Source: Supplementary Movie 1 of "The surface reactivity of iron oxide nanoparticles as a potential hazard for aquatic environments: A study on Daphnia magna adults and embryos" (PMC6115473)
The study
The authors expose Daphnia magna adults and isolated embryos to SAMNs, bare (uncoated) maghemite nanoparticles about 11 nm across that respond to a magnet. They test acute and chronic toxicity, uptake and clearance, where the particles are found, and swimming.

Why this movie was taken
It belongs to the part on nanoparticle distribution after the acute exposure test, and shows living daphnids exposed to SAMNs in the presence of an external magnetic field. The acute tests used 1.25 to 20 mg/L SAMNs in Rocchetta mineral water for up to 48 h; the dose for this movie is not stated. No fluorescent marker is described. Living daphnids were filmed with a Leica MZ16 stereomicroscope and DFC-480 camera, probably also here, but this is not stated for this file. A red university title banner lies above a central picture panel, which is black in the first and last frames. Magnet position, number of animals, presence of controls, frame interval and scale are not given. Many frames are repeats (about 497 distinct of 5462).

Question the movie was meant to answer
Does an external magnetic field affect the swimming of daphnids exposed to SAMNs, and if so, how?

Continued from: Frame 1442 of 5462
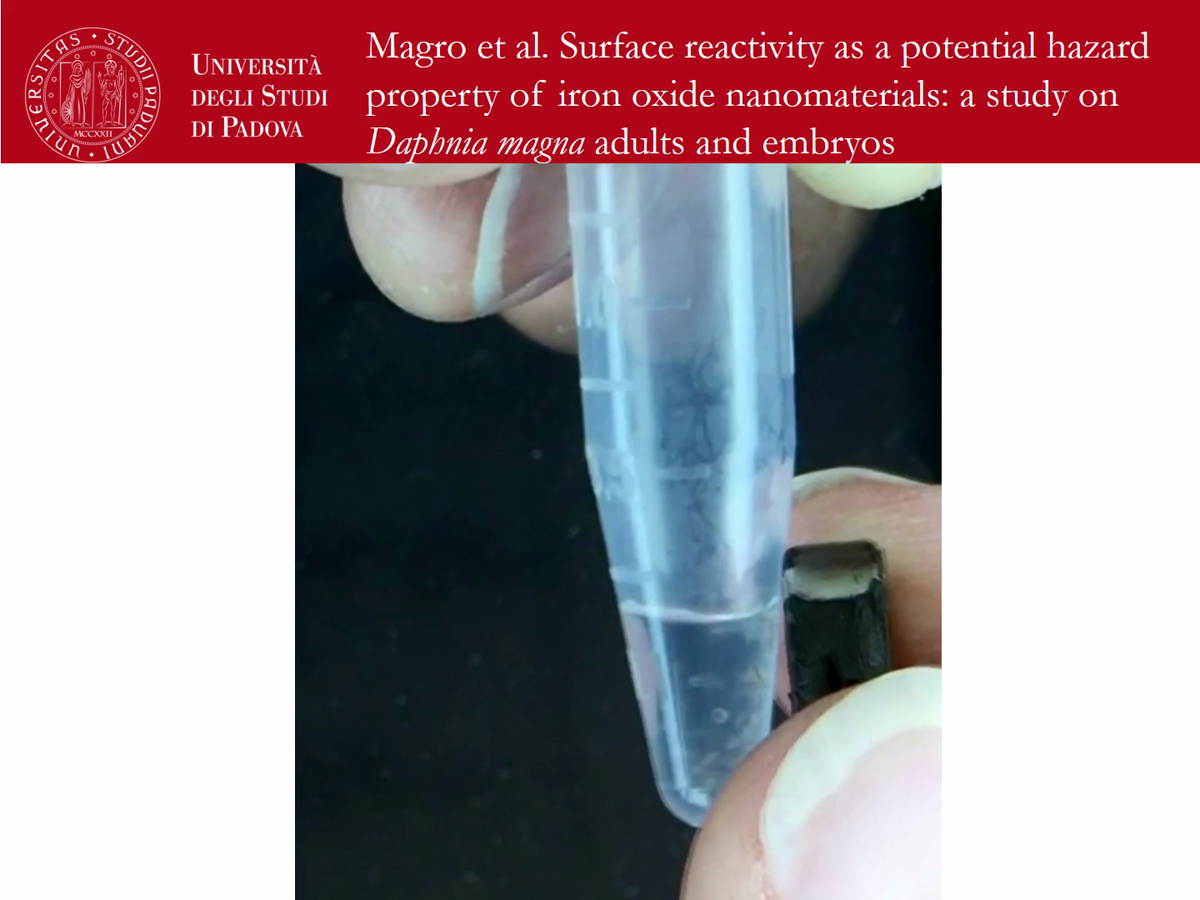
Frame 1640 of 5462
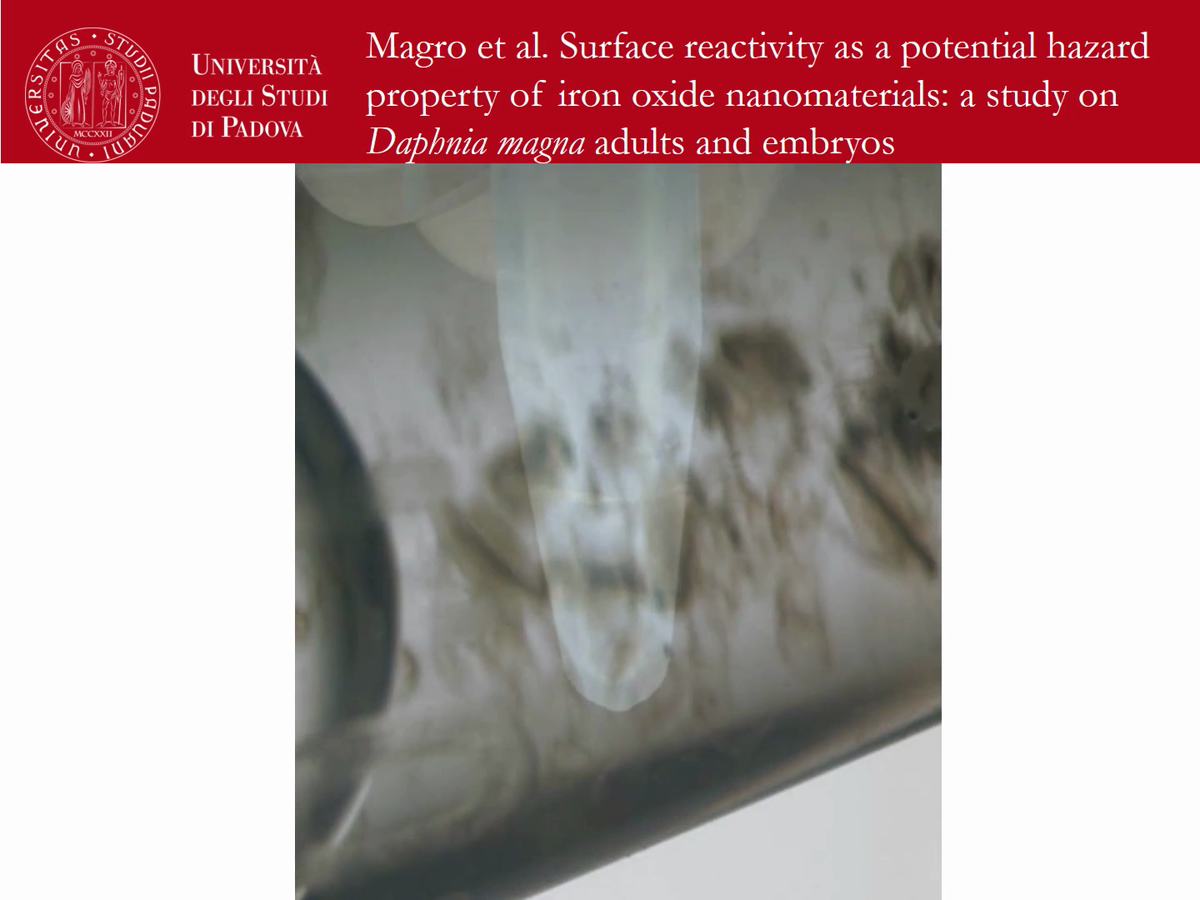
The pale daphnids complete their capture and then disperse, matching the first group. With the magnet against the tube, tan bodies line the near wall and the rest of the visible water is almost empty. Thin dark lines within several of them look like filled guts, so these animals need not be less loaded than the dark-looking ones. Just after the magnet leaves, the bodies are still on that side. They then spread into mid-water, to the far side and toward the surface, as expected if antennal hops resume control once the pull has gone. A few whitish flecks keep the same place relative to the tube wall and are moulded marks, not animals.

With both tubes responding alike, the movie has so far shown no group that ignores the magnet, so hand shade has not been tested separately.

The movie is now dissolving into a closer view of what are probably daphnids, with dark masses and slanting bands crowded inside a tilted vessel. The dark bands could be guts packed with maghemite, but the blend hides gut outlines and limbs. Loose aggregates remain possible, and a magnetic response cannot be judged yet.

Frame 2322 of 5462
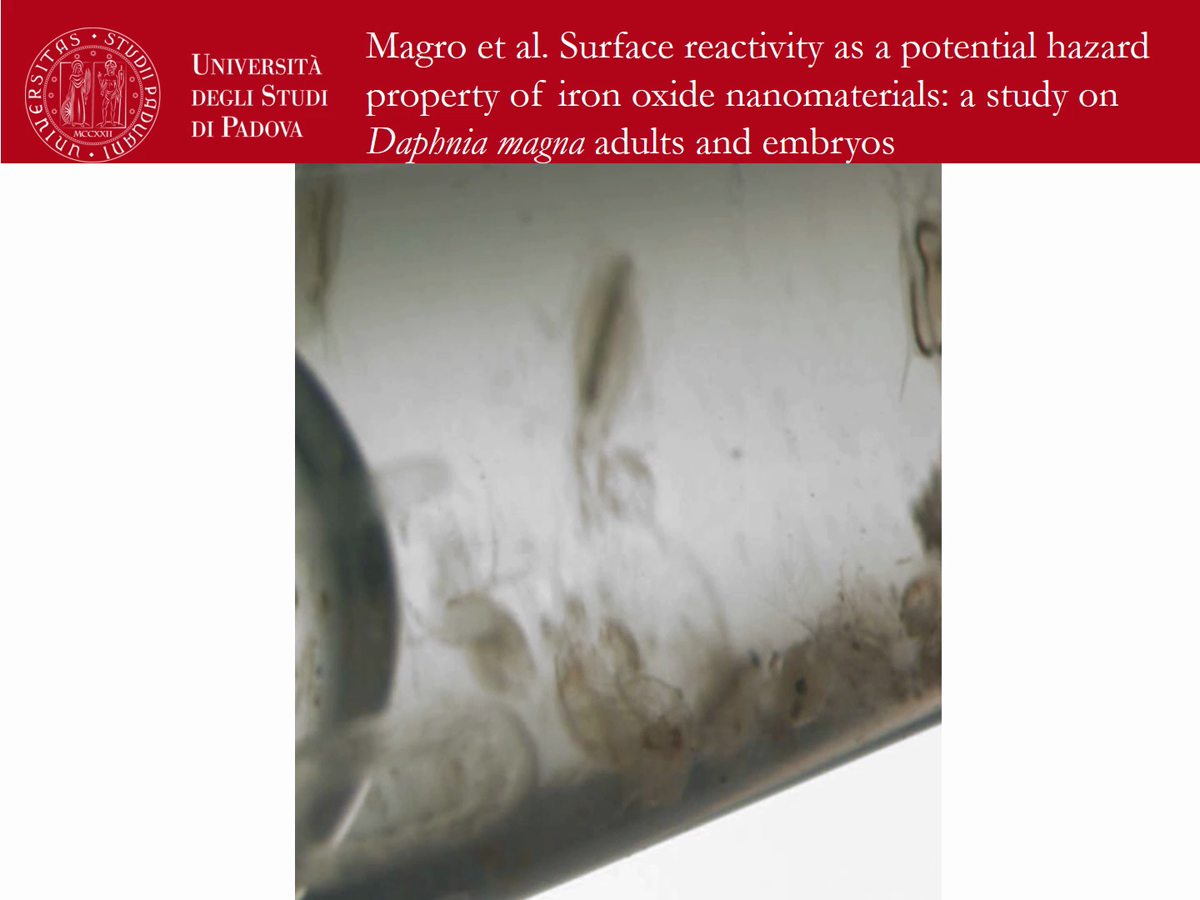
Two populations share the vessel: daphnids that swim, and bodies and debris that are held. For the first part of this stretch three dark bodies and many shell-like pieces keep almost exactly the same place, out of focus as if against one wall, while sharper daphnids cross the upper water, turn, and spread their antennae. The held pieces lean along a shared axis. An unseen magnet aligning and pinning particle-coated cuticle and loaded animals would explain both, though limp animals or carcasses stuck to the wall could also stay there.

The whole held set then lets go within a few successive views. A dark clump at the side wall moves down first, then the bodies and shells slide down and toward the higher end of the sloping lower wall, leaving clear mid-water and a brown bed. The bed is thickest toward that higher end, where settling alone should let it run downslope, so a magnet moved beneath may be drawing it there, although simple release is not excluded.

The swimmers are not carried down with it: several stay high with antennae raised, so their thrust exceeds any pull they feel. The dark band inside each carapace now looks like gut, but food could darken it too. By the end a few pale shells stand up from the bed again.

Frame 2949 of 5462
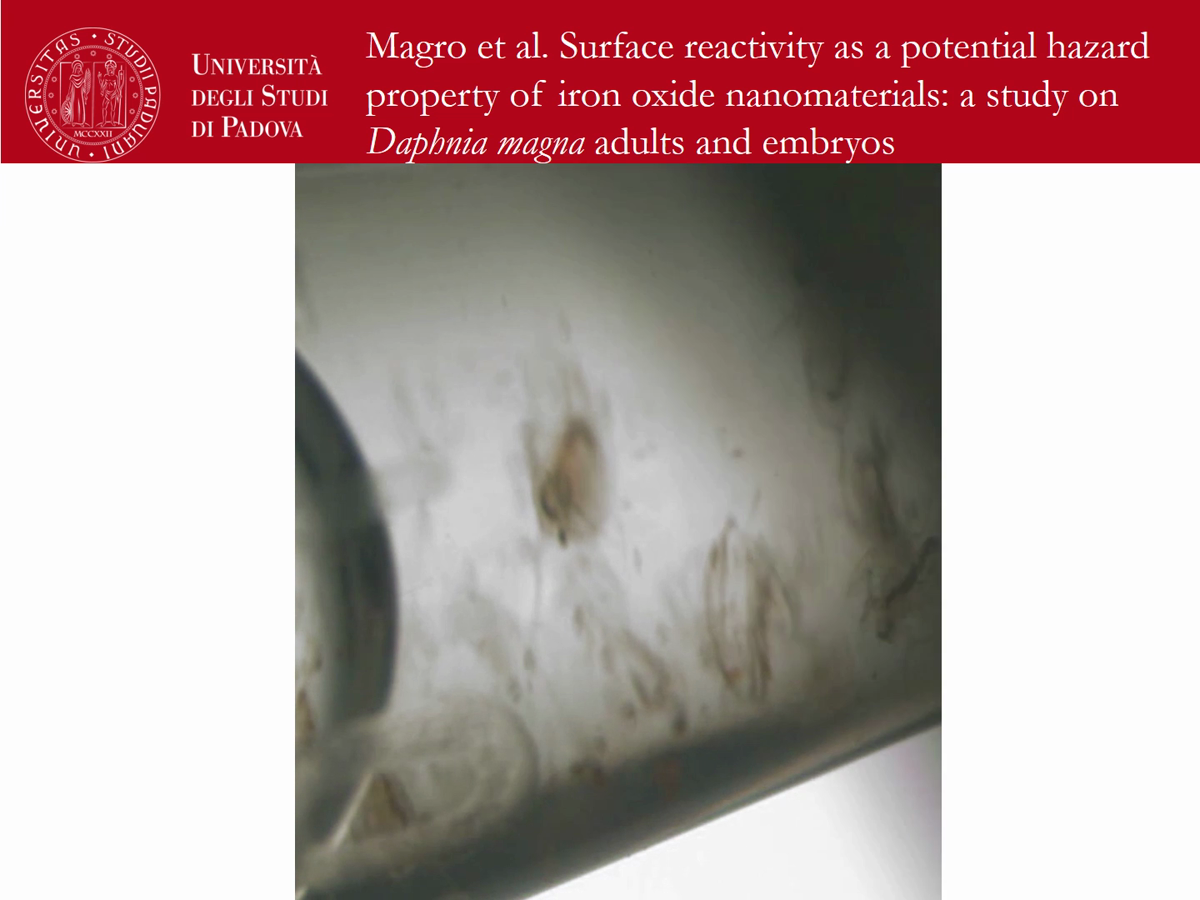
The daphnids swim freely at first: bodies in the upper water change place and heading from view to view, and several show spread second antennae. Their load can now be placed better. The dark band is a curved tube running from just behind the eye toward the rear, so it is a filled gut. Maghemite fits this, though food could look similar.

The brown bed then leaves most of the lower wall. It slides toward the wall's higher end and gathers as a clump against the side wall, while pale, shell-like pieces stand upright together where the bed had been. This is movement up a slope by dense, passive material, before any magnet is visible, so a magnet just outside the view is the likeliest cause, although stirring remains possible. A dark-gutted animal later appears right beside the clump, probably drawn or snagged, while others still cross the upper water.

A dark, out-of-focus object, probably the magnet or the hand carrying it, then enters from the upper side and begins to hide the clump. One daphnid stays in mid-water, turning head-down where a limp, probably moulted shell had hung. It may be entangled, so its failure to follow says little about its load.

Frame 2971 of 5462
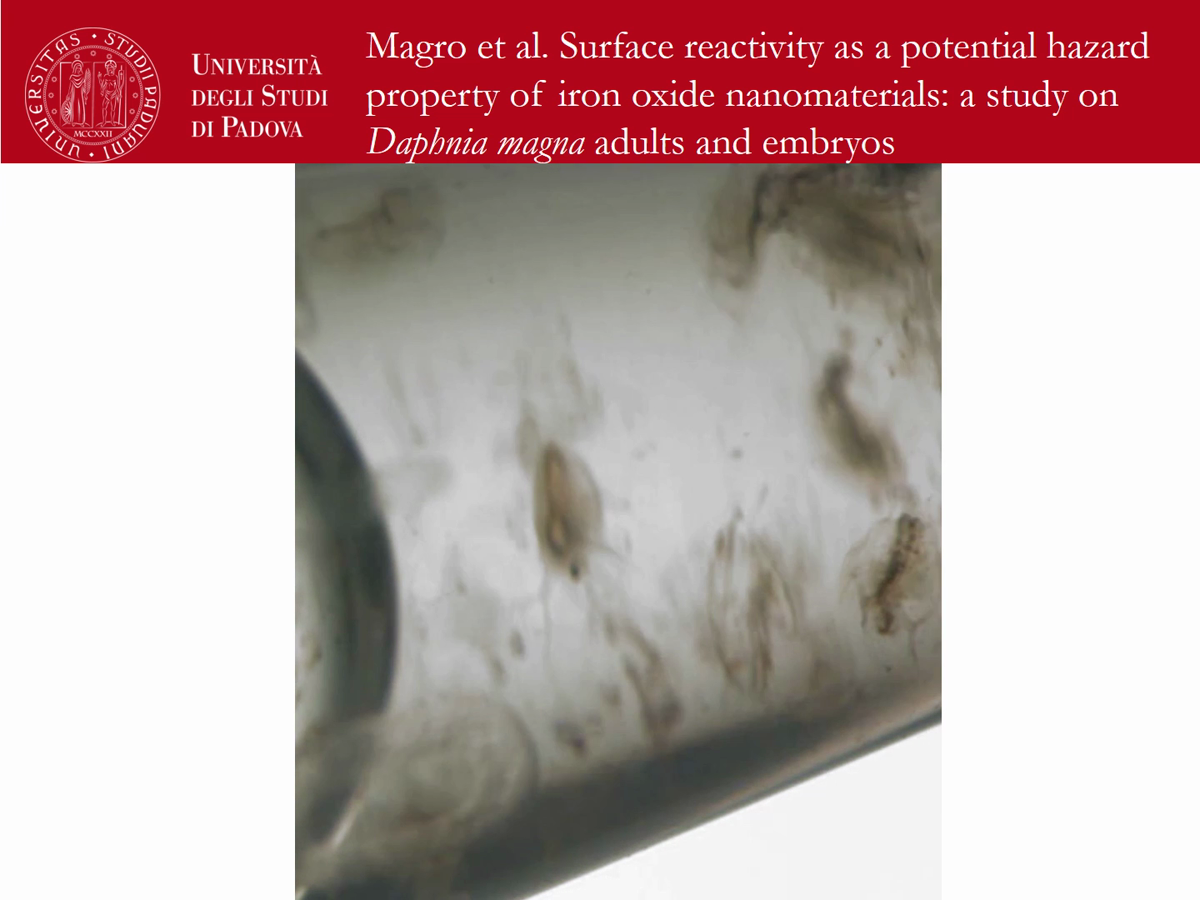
The magnet has probably shifted the gathered material toward the upper corner. Just before the dark object arrives, a clump sits on the side wall with a few loaded animals near it. After the object sweeps across the vessel and leaves view, a brown tangle of bodies and shell-like material hangs at the upper corner, part of the clump remains on the side wall, and little lies along the lower wall. Dense, passive material should sink, so a field acting on maghemite is a reasonable explanation, especially if the magnet remains just out of view. The shadow hid the crowd while it moved, so its assembly is not directly seen.

A curved, dark body hangs between them, and the clump on the side wall encloses a beaded dark band that may be gut contents. The pale, probably moulted pieces stay upright as the shadow passes. They had stood up as the bed slid away, so a continuing field could be holding them in line, although adhesion to the wall would look the same. The head-down daphnid turns slightly but keeps its place, with fine strands below its head, which supports entanglement.

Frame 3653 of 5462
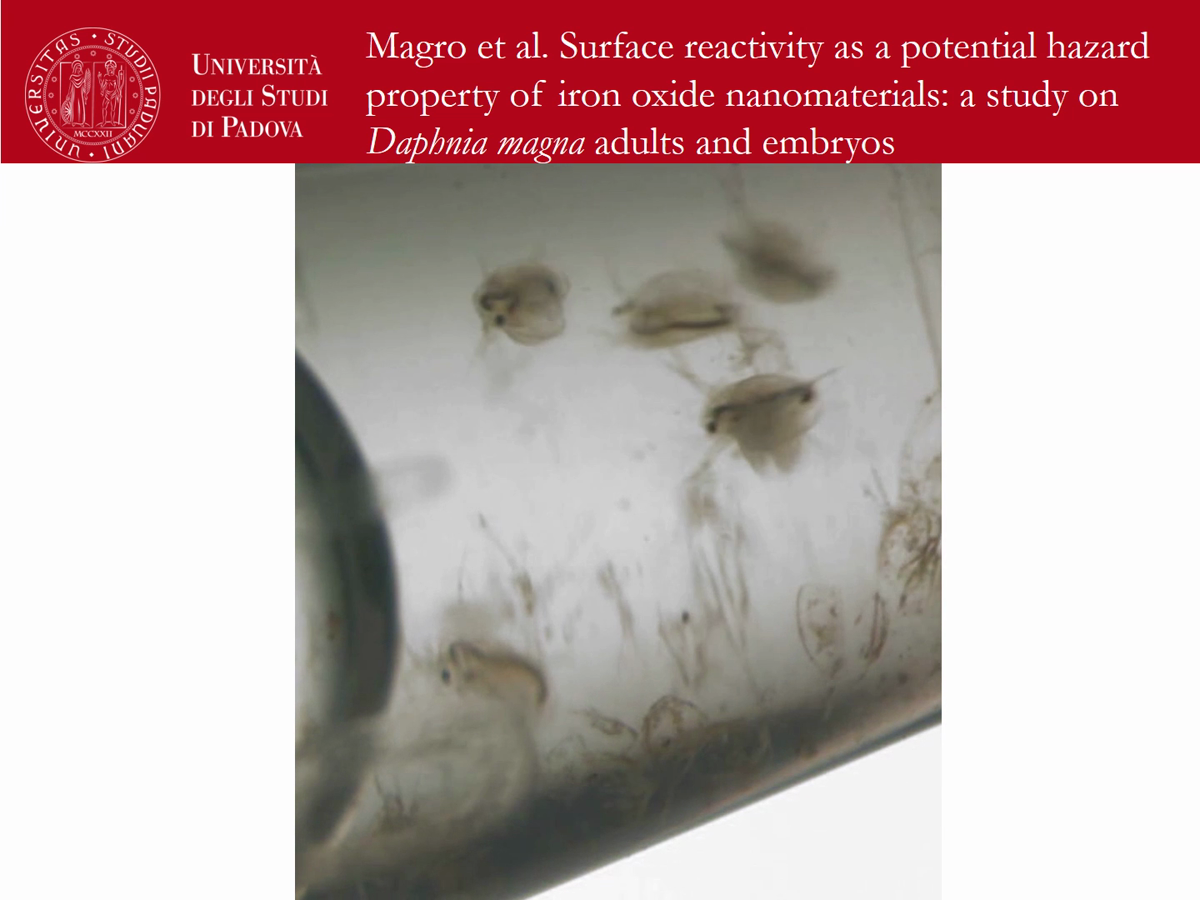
The daphnids and the passive material are moved up, down and up again, and the cause comes closer to view. A dark mass, the magnet or a crust of particles at it, grows at the upper side wall. Dark-gutted bodies line up beside it, at one point two guts end to end leading into it, as loaded guts would along a field. When the mass goes, these animals scatter. Meanwhile the head-down daphnid drifts to the lower wall, still head-down, so it was not fixed in place; an animal there then lies level and almost still for many views while others swim past.

The tangle next moves down the side wall and a bed builds on the lower wall, its base a black, granular crust that looks like packed particle aggregates. Daphnids with raised antennae stand on it, and the upper water empties. Just then an object, probably a gloved fingertip, shows beneath the vessel. Straight afterwards crust, cuticle and animals slide along the wall to its higher end and lift off, leaving the wall thinly covered. A magnet carried below and then up explains this far better than settling or stirring.

By the end four daphnids are in the upper water, three with nearly level guts, while most shell-like pieces stay low, many upright. Thrust probably explains their height; an unseen magnet could still set their tilt.

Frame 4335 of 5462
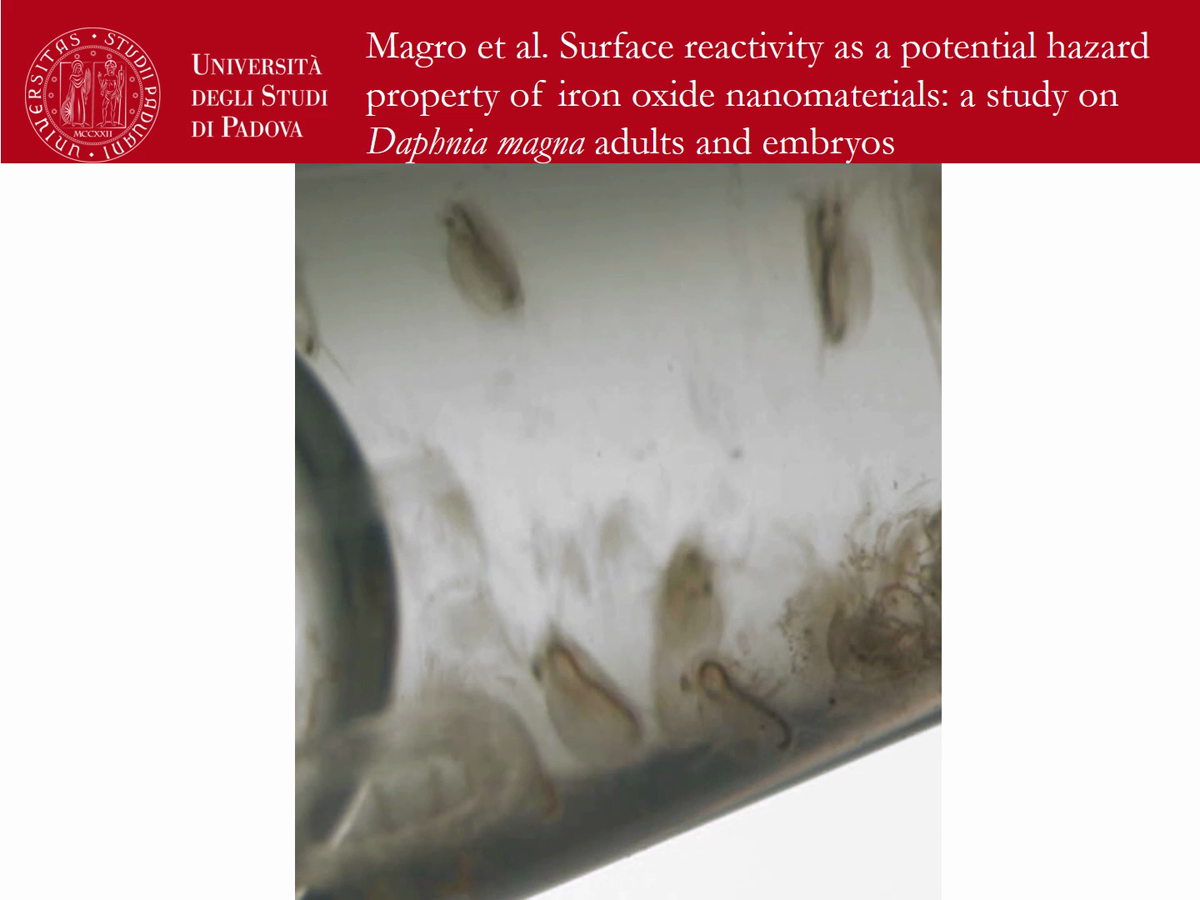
The living daphnids swim more independently than the cast cuticle around them, but they are not unaffected. The upright shells and bed leave the lower wall, and brown, shell-like tangles collect at the side and upper part of the vessel, with a dark-gutted animal lying among them. Rising dense material fits a magnet outside the view pulling on particle-coated moults, though stirring or currents from swimming could also lift it.

Meanwhile dark-gutted animals spread from the upper water to just above the lower wall, antennae extended and guts pointing in many directions, although several crowd at the side wall beside the tangle. A field strong enough to align all of them should have imposed a shared axis, so any hold is weak or limited to animals close to the magnet.

Then, within about two successive views, the tangle drops from the side wall to a low heap and most of the animals in sight are low as well, leaving the upper water nearly empty. So sudden a joint descent fits a magnet moved below, or release from above followed by sinking. The animals recover first: within another view or two some are high again, head-up, while the tangle stays down. By the end two hang high and others stand head-up near the lower wall. That is their usual hopping posture, so it needs no magnetic torque.

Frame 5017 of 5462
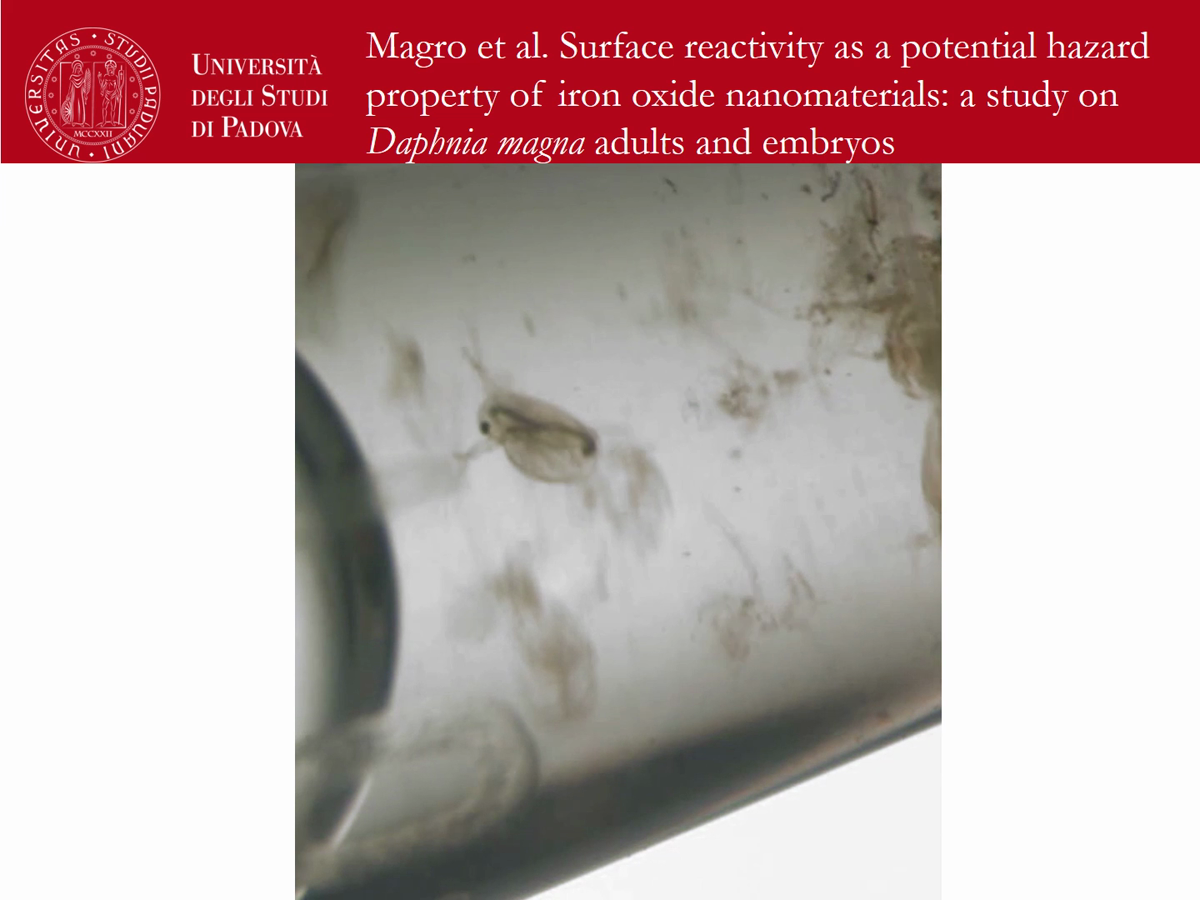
The cast cuticle goes through another fall and rise, while the living daphnids keep swimming through it. Brown tangles and shell-like pieces first build a bed along the lower wall, with animals standing head-up just above it, antennae raised. The bed then thins, debris and animals mix in mid-water, and by the end the tangle hangs at the upper side with the lower wall almost bare. Stirring should scatter such dense material and then let it settle, so its collection at one upper place favours an unseen magnet pulling on particle-coated moults, although currents could help lift it.

The animals respond less uniformly. Several appear near the rising tangle, perhaps drawn by their own load, yet they point in different directions, and one with a dark-filled gut ends in mid-water, nearly level, facing away with its antennae spread. Antennal thrust probably still competes with any pull at this distance. Its gut contents cannot be identified by darkness alone, so whether it carries maghemite remains unproven.

